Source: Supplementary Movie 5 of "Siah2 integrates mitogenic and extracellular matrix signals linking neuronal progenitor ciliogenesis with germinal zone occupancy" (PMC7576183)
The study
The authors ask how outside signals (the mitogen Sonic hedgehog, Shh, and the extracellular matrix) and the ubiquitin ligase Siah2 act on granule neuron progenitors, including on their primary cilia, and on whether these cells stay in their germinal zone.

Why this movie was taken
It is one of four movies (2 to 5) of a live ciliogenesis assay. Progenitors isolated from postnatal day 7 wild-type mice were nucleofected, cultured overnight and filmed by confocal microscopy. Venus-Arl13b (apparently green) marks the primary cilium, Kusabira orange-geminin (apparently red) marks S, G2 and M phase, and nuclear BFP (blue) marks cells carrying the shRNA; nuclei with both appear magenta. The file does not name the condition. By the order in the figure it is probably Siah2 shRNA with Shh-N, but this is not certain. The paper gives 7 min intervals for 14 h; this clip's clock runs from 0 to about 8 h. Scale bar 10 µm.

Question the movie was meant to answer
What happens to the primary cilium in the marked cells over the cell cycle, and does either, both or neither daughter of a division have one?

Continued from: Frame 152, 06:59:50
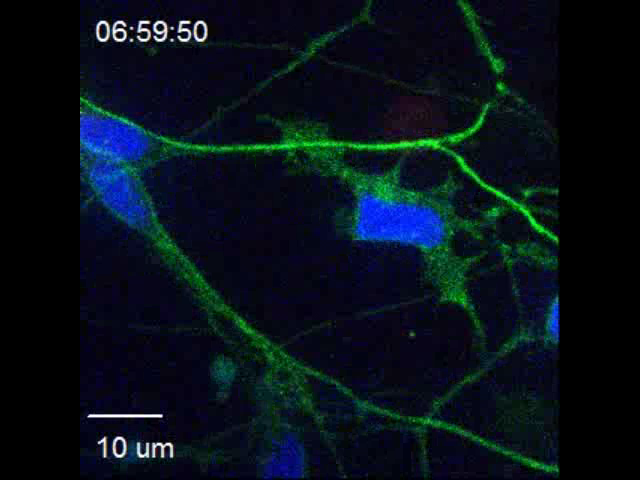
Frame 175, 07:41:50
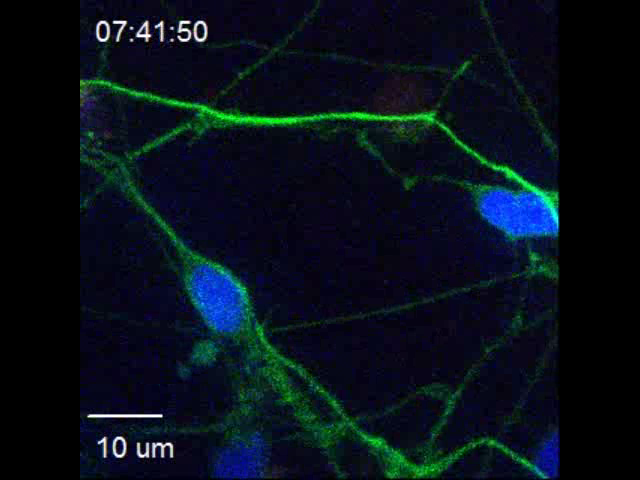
The first division's lower daughter has stopped exploring and become a bipolar migrating cell, still without a convincing cilium about four hours after mitosis. By 07:11:50 its side protrusion had gone, and the broad sheet toward its sister soon thinned to a trailing process. The nucleus rounded, then elongated and moved about 16 µm to the field edge in bursts of 5-6 µm, probably driven by actomyosin and microtubule motors.

The Arl13b-rich patch changed sides as the cell polarised. It sat in or over a hollow in the nuclear flank from 07:05:51 to 07:17:51, reached the leading nuclear tip by 07:23:50, and was weaker there six minutes later, before the bright neurite covered that end. The larger nuclear burst came afterwards, by 07:41:50. This fits Golgi or vesicles around the centrosome, since the Golgi of granule neurons elsewhere moves into the leading process before the nucleus [PMC4289176]; early ciliogenesis remains possible.

Of the two touching nuclei across the field, the brighter, probably the upper daughter, had left by 07:23:50. The other, probably a bystander, then slid 12 µm along its thick process in six minutes and 6 µm in the next six, with no compact focus. Geminin remains absent from these nuclei, so nothing shows re-entry into S phase.

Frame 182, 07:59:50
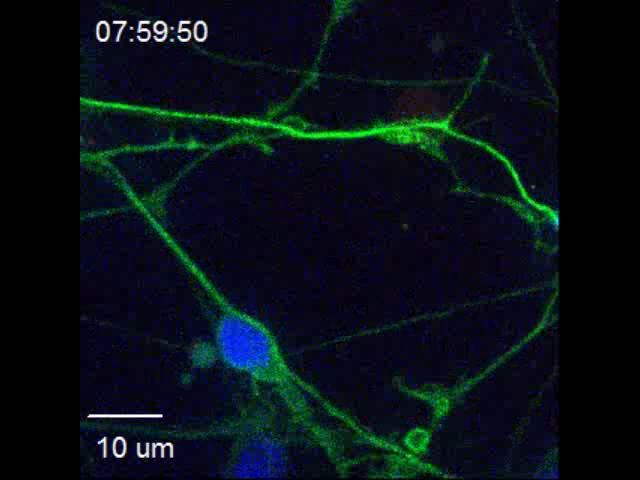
The first division's lower daughter is leaving the field as a migrating cell, so the movie ends its record without a visible cilium about 4.3 hours after mitosis. Its rear nuclear edge advanced about 6 µm in the first six minutes and then more slowly, probably after an actomyosin- and microtubule-driven burst. Its trailing process followed, with its bend shifting about 7 µm the same way, and still reaches the bright neurite.

The bystander's nucleus moved another 5-6 µm along its process, then slowed to about 1 µm in the last six minutes as it rounded. Cytoplasm fills the swelling ahead of it, where granule neurons elsewhere place the centrosome and Golgi, but no compact focus appears there.

Nearly 30 µm away, a protrusion on another process swelled, then gave way to a smaller tip and a 3 µm ring, probably a vacuole or membrane loop, not a cilium.

Overall, Arl13b foci entered both divisions, but only one second-division daughter clearly kept one; Arl13b alone cannot prove an axoneme.

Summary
Granule neuron progenitors receive Shh through a cilium built on the mother centriole, so division forces them to dismantle, carry or rebuild it. Two BFP-positive progenitors began in S/G2, each with an Arl13b focus. In the central cell, one focus had become two by 02:05:50, and these separated to about 7 µm by 02:35:51, probably on separating centrosomes. Geminin left the nucleus by 03:05:50, as the envelope probably broke down. The cell was round by 03:17:51 and split by 03:29:50, with geminin gone, fitting APC/C-driven destruction. The right-hand progenitor followed more slowly: geminin spilled at 04:17:50, and it had divided by 04:53:50.

The daughters extended processes and moved their nuclei in bursts, probably through actomyosin and microtubule motors. The first pair parted, met again at 05:53:50, then separated for good; one became bipolar by 07:41:50. Geminin stayed absent from all daughter nuclei that could be judged, fitting G1 or cell-cycle exit.

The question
Partly. Arl13b foci persisted into both mitoses (03:23:50, 04:29:50), so they were not fully lost beforehand. In the first division, a spot lay beside each daughter nucleus (03:35:51), but by 03:59:51 the lower may have held both. Distinct foci were gone by 04:23:50, only faint dots and a broad perinuclear patch followed, and neither daughter showed a convincing cilium up to about 06:59:50 (upper) or 07:59:50 (lower). In the second, one daughter clearly kept a focus (04:53:50 to 05:29:50) before its tip left view; its sister showed at most a faint spot in one frame. In Supplementary Movie 3, filmed with the same markers, both daughters of a division carry rod-shaped cilia about two and a half hours later, so cilia of that size should have been seen in the first pair when in focus and unobscured. Shorter ones could be missed: newly differentiating granule cells in tissue have cilia of about 0.5 µm [PMC11320830]. Because neither file names its condition, and this one has no axoneme marker or full depth, the movie establishes neither two ciliated daughters nor a Siah2 effect.

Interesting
First, the central cell carried two Arl13b spots, widely separated about 30 minutes before envelope breakdown, while the other showed one reliably. Both centrosomes may hold ciliary membrane, or one spot may be a shed tip or vesicle. Electron microscopy of mouse cerebellum found no axoneme or membrane vesicle on mitotic progenitor centrioles [PMC11320830], so culture or extra Arl13b may favour retention. Confidence that there were two spots is high; that they were centrosomes, moderate. Test with live centrin plus an axoneme marker, in full z-stacks.

Second, one spot moved from the upper to the lower daughter's nucleus by 03:53:51, and a similar body appeared in cell-free space at 04:17:50, then vanished. Daughters may pass on or discard ciliary remnants. Confidence is low; differently labelled membranes and faster volumetric imaging could test it.

Third, the retained focus led its nucleus down the process (05:29:50), yet daughters without visible foci migrated too; in one, an Arl13b-rich patch reached the leading nuclear tip (07:23:50) before a nuclear burst. Motility may not need a cilium, although a centrosome and Golgi could still lead. Confidence is moderate. Test by labelling centrosomes, tracking nuclei after ciliary loss such as Ift88 deletion, and staining for Atoh1, p27 and NeuN.

